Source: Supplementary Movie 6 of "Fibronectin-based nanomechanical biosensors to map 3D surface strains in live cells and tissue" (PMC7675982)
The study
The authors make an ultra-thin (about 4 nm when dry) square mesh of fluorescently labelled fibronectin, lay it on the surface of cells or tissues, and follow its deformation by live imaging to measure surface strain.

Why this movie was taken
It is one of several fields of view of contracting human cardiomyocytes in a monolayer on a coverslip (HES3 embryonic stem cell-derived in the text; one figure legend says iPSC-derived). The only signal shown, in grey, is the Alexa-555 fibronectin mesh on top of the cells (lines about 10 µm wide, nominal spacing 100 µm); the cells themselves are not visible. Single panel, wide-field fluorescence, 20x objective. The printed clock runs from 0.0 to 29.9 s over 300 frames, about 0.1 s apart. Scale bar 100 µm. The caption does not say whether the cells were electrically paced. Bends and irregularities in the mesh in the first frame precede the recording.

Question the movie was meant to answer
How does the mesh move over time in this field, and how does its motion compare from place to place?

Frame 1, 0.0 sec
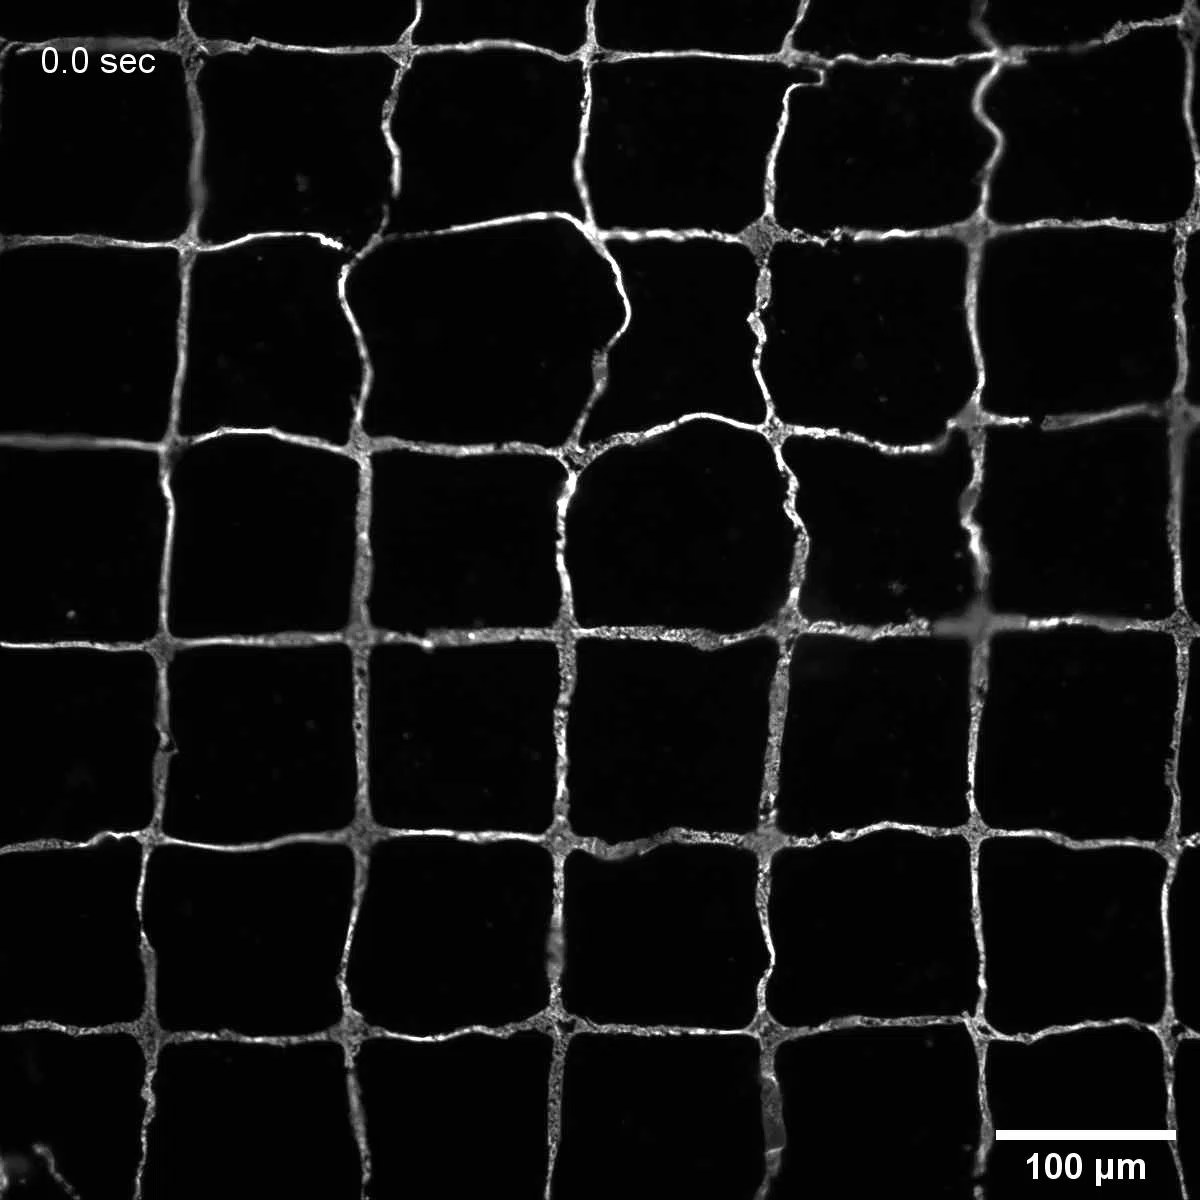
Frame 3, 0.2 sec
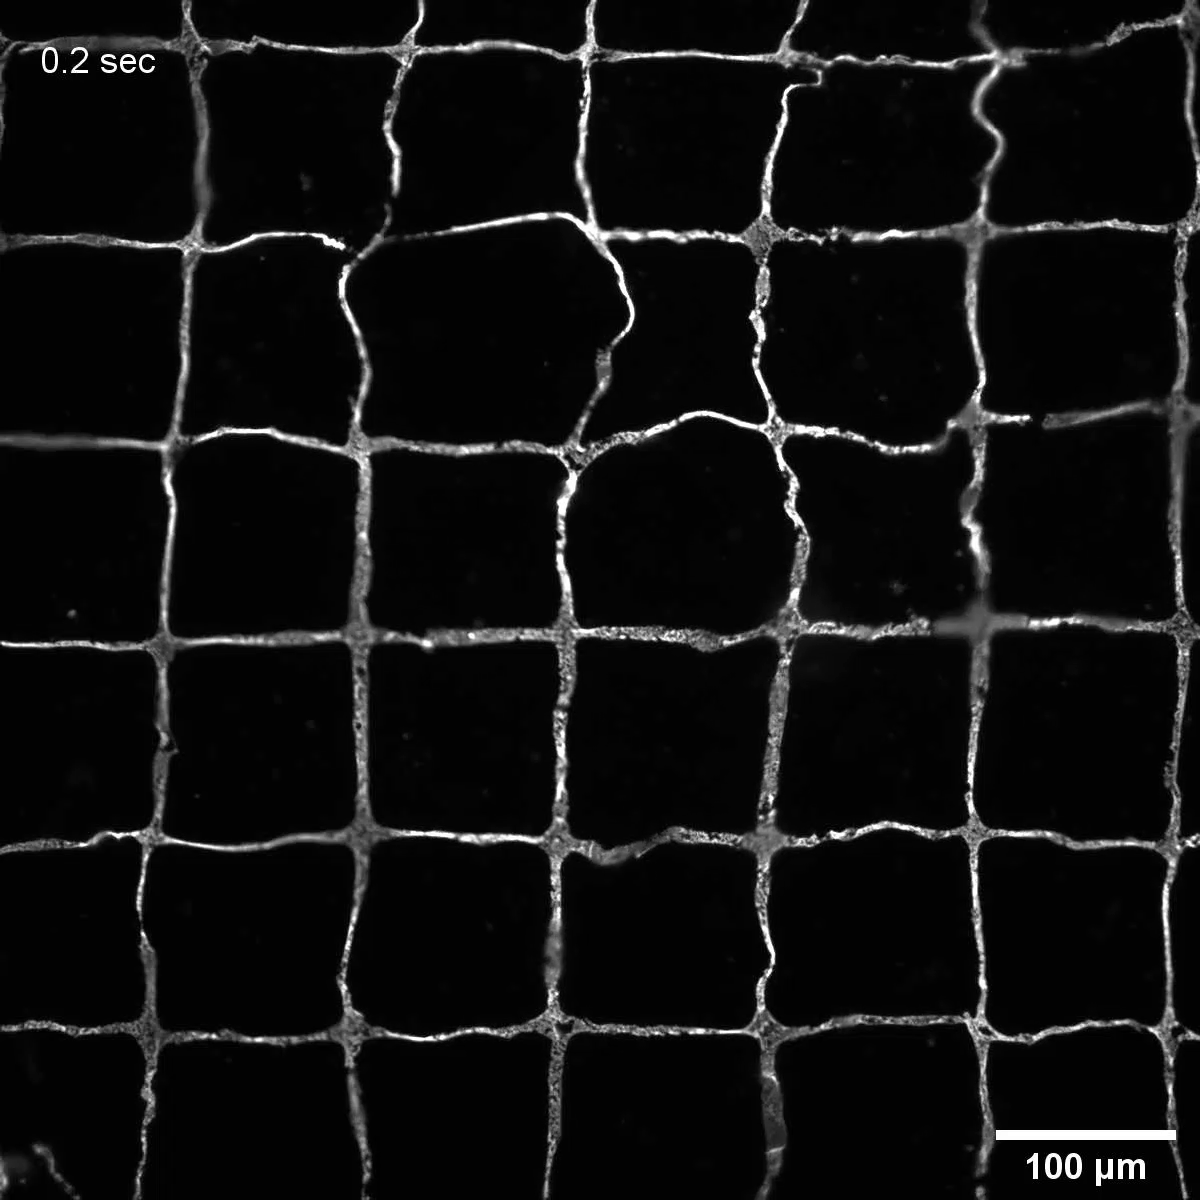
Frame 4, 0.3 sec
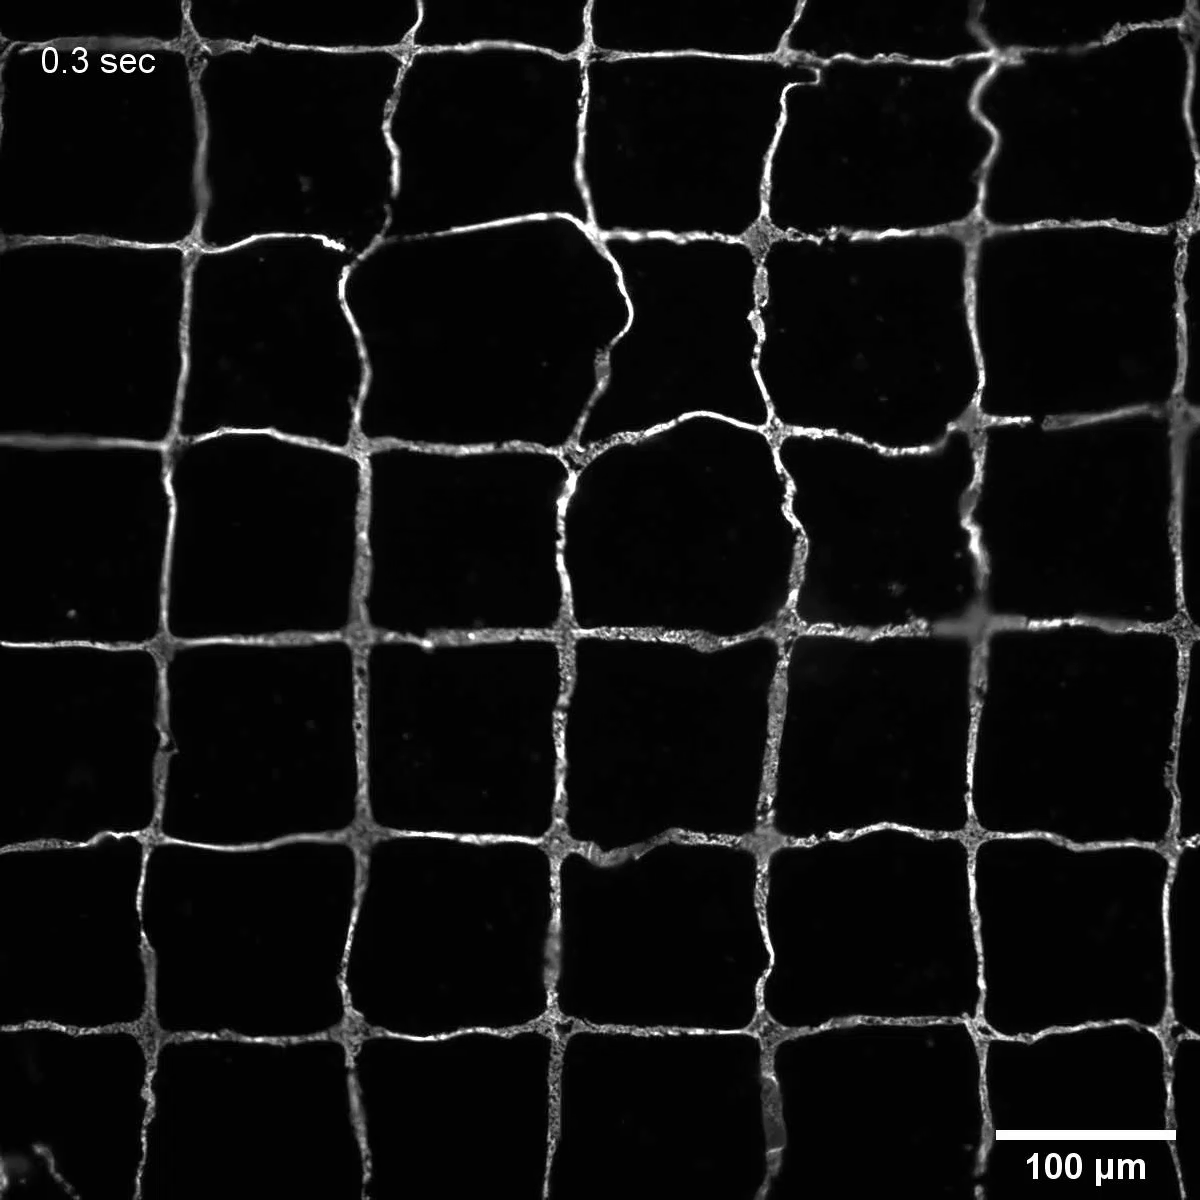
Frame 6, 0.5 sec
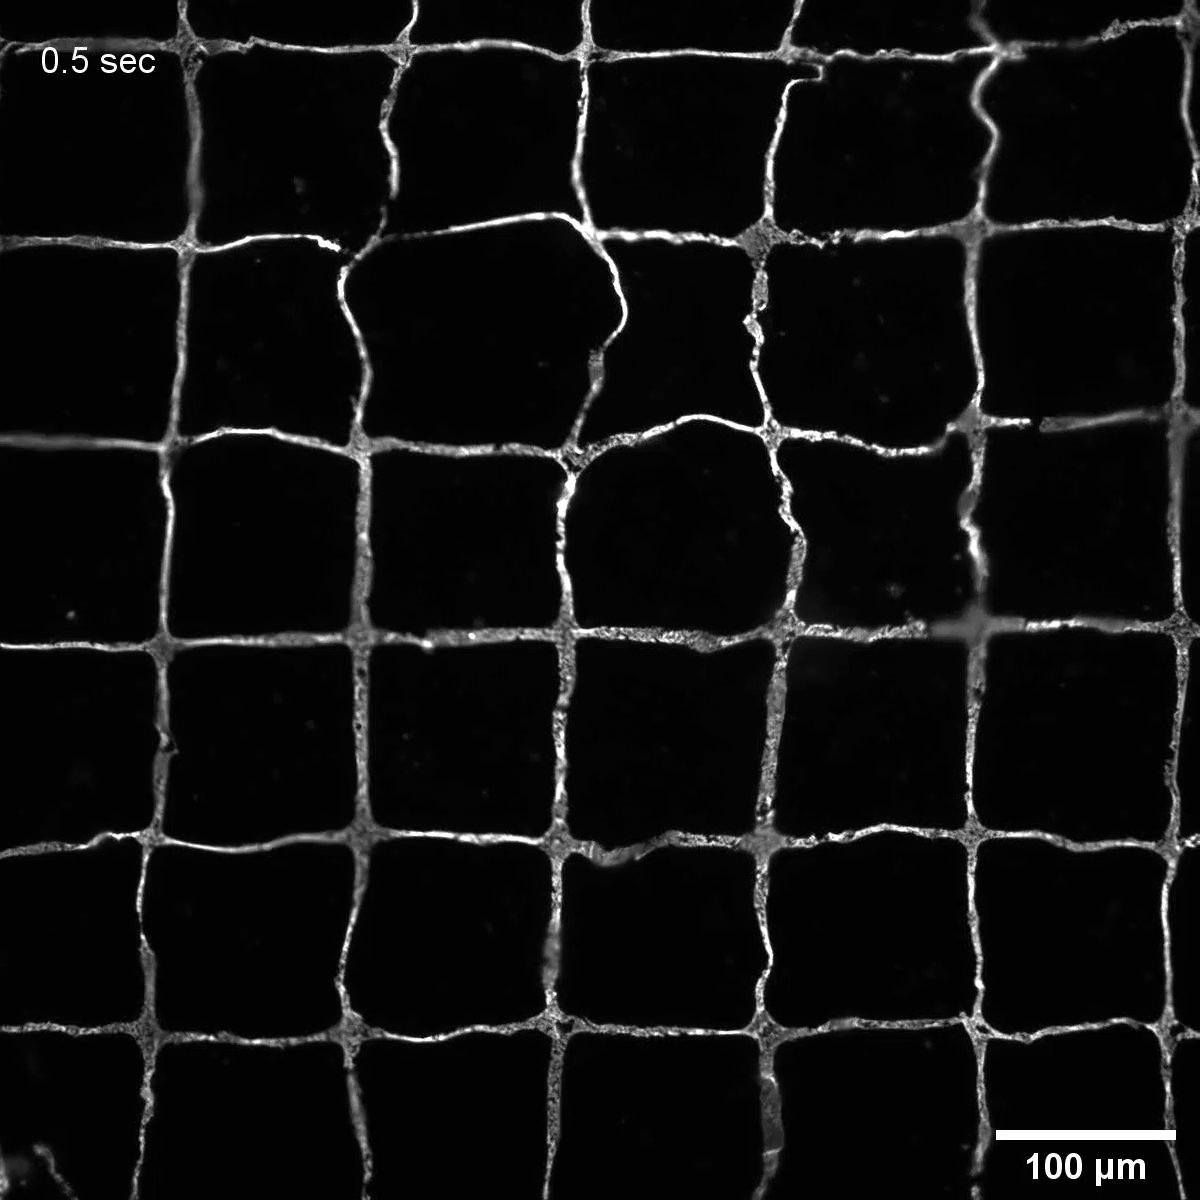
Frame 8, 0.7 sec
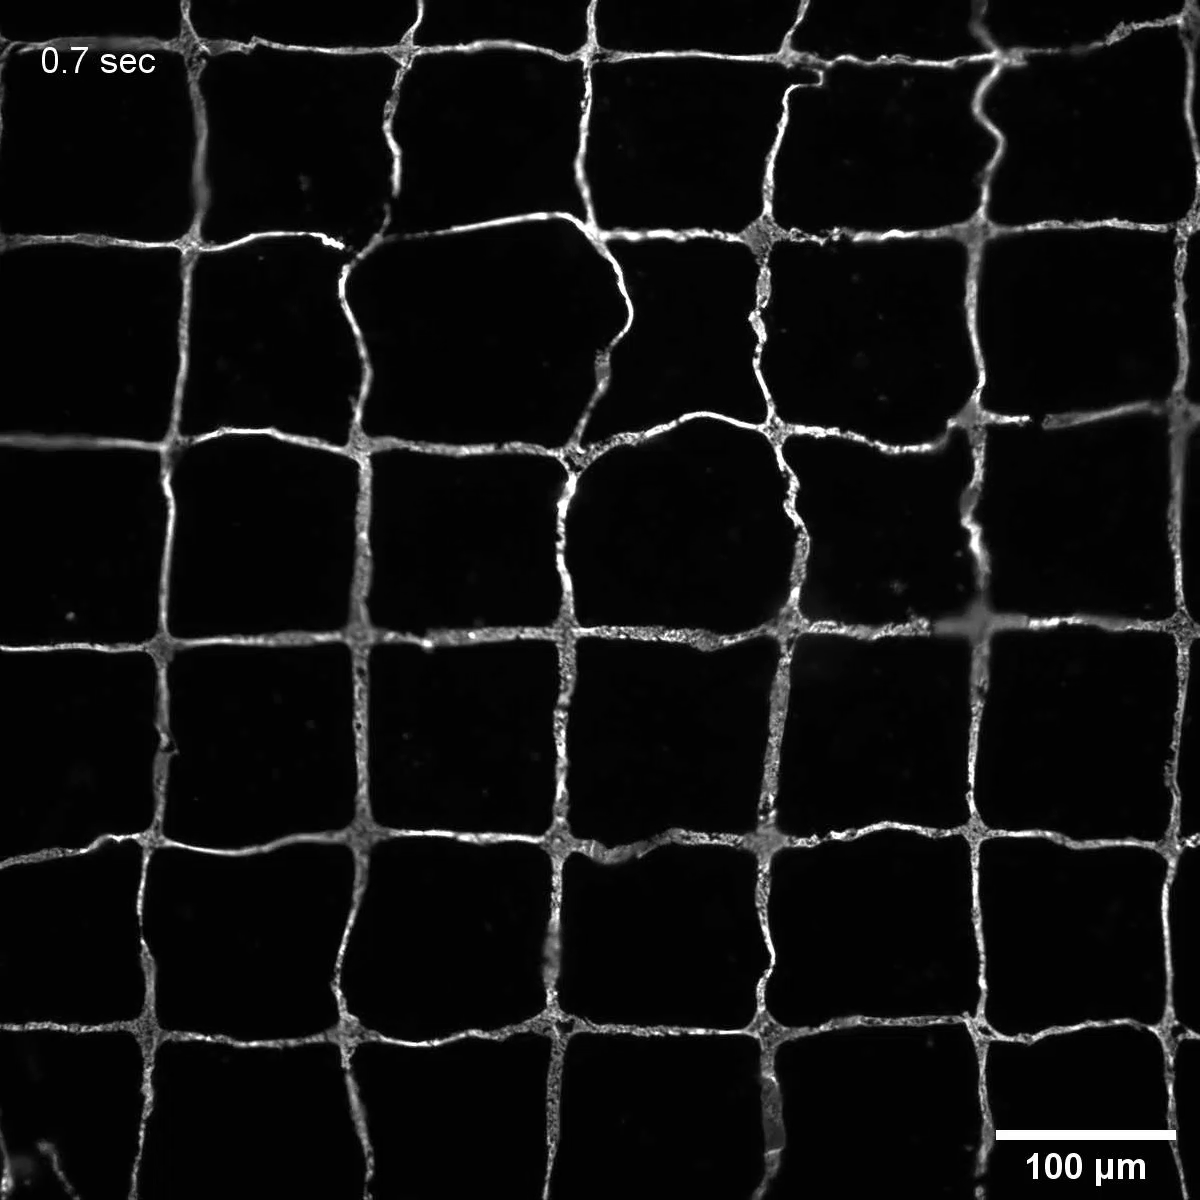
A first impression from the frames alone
The 2:1 rhythm slips by one beat twice, and each slip falls in a run of short upper intervals. Mixed: combining the corner times in the notes with kymograph beats gives captures on upper beats 1, 4, 6, 8, 11, 13, 15 and then every second beat. Two gaps of three beats (0.5 to 2.2 s and 5.1 to 7.1 s) among otherwise two-beat gaps agree with the independent totals of 42 and 20. This revises note 5, which described capture on every second beat from the start. After a pair of long intervals (about 1.6 s) the corner follows promptly. After pairs of short intervals (about 1.3 s) the outcome varies: prompt at 5.1 s, absent near 1.4 and 6.3 s, and about 0.3 s late at 10.3 s. Established knowledge: a prompt, late or missing response near a critical recovery time is typical of rate-dependent conduction block. Inference: this corner or its entry path recovers in about 1.3 s, and the steady 1.45 s double interval lies just on the safe side.

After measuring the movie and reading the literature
Slow heart-cell patch skips beats when rushed
In one film of human heart cells, a corner contracts on every second beat of the rest of the sheet, and in the three tests where the beats came fastest it followed late twice and failed once, which fits (but does not prove) blocked conduction at a slowly recovering passage.

What cannot be tested comes first: no voltage, calcium or pacing exists for this field, so conduction block is an inference from motion. The slip rests on one field and three events, all in the first 11 s.

The sheet moves as two domains, most of it at about 1.37 Hz and the lower left at half that rate. The authors mapped this split in Fig. 4e. The question here is whether the 2:1 rhythm slips and why.

It does slip. The upper sheet makes 42 beats and the far-left corner 20, on beats 1, 4, 6, 8, 11, 13, 15 and then every second one, as the first reader listed. Both three-beat gaps contain short upper intervals of 0.61-0.65 s.

The relation to preceding intervals holds. Of 18 second-beat tests, the three with the shortest two-interval sums (1.25, 1.30, 1.31 s) are the three abnormal ones: failure, 0.43 s late and 0.19 s. The other 15 were prompt. The ranking has a chance of 1/816, though chosen after seeing the data, and 1/10 if only the first five tests are compared. Upper contraction was close to normal at those beats.

Two corrections matter. The opening gap follows a corner response about 0.57 s late, so beat 3 arrived only 0.67 s afterwards; just one of the two slips is a plain failure. And at beat 10 a strip near x=560 px did contract, while nodes about 110 µm or more to the left stayed still; 19 other silent beats showed no such motion. At beats 1 and 15 the strip also moved first.

Some measurements go the other way. Beat 17 was prompt after only 1.18 s, unless recovery is counted from the strip. Strip weakness at beat 10 appears in two measures but not a third. Steady corner and upper intervals correlate only at 0.54.

The best reading is recovery-dependent block at a link between strip and corner, about 70% likely. A corner pacemaker is less likely: after the failure it waited 1.99 s and then followed at its usual lag. Excitation without contraction remains possible. The critical time is about 1.1 s since the corner's contraction, which matches the reader's 1.3 s counted as two upper intervals.

Movie 4 is uniform in mesh and calcium, while the same test finds the half-rate zone here. Movie 7 has 2:1 zoning but the reverse slip. The paper, in the passages and figures viewed, reports the split but not the slips. Such blocks are textbook and modelled.

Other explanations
1. Independent slow pacemaker in the corner, phase-locked 1:2 (about 13%). For: steady 1.45 s interval late on; the late response at 1.60 s could be an escape beat. Against: after the beat 10 failure no escape came at 1.6 s; the corner waited 1.99 s and then followed beat 11 at 0.13 s, one event.

2. Corner excited on every beat but failing to contract (about 12%). For: no voltage or calcium in this movie. Against: it does not readily predict full-size contractions 0.43-0.57 s late. Not excluded.

3. Passive pull explains the strip motion at beat 10 (below 5%). Upper motion was near normal at that beat, and 19 other silent beats gave no positive strip excursion. Link sites beside the strip, however, probably are pulled by it.

4. Tracking or frame artefact (below 2%): regions and four thresholds agree.

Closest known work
Nearest for the phenomenon: PMC4935945 (opened in passages), simulations in which every second wave is blocked at a heterogeneity with longer refractory period, called a well-known Wenckebach block. Same: 1:2 block at a heterogeneity. Differs: a model, no living sheet, no contraction readout.

Nearest for the data: PMC7675982 (source, opened in passages), same field, frequency split mapped, no beat-to-beat timing.

PMC5339708 (opened in passages): pacemaking and activation maps in hESC-cardiomyocyte sheets; my keywords found no 2:1 block.

PMC9299844 (opened in passages): multiphasic contraction in hiPSC-cardiomyocyte monolayers on rigid surfaces despite uniform action potentials; a caution on reading motion as excitation.

Lengthening delay before a dropped beat is textbook electrophysiology (established knowledge). Nine searches showed no title or abstract with this slip in a human stem-cell-derived monolayer. Left as new: the beat-by-beat delay and one abortive entry contraction read from a mesh in this field.

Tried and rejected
- First tracking run gave no output; replaced by a lighter tracker.
- Both slips as simple failures: rejected for the first, where late capture at beat 1 explains silent beat 3.
- A single recovery clock from the far-left contraction: beat 17 does not fit.
- Strip amplitude as clearly graded: holds in checks, not in a check, so not relied on.
- Feedback of the corner on upper rhythm: intervals after captured and silent beats are similar after about beat 17.
- Corner intervals against two-beat upper intervals in the steady part: correlation only 0.54, with jitter near timing error.
- Movie 7 as a repeat: the slow region stays at 1.35-1.63 s while the faster area loses intermediate beats late on, the reverse of this slip.
- Movie 8 is a strain rendering; Movie 5 is a small example region, not analysed.

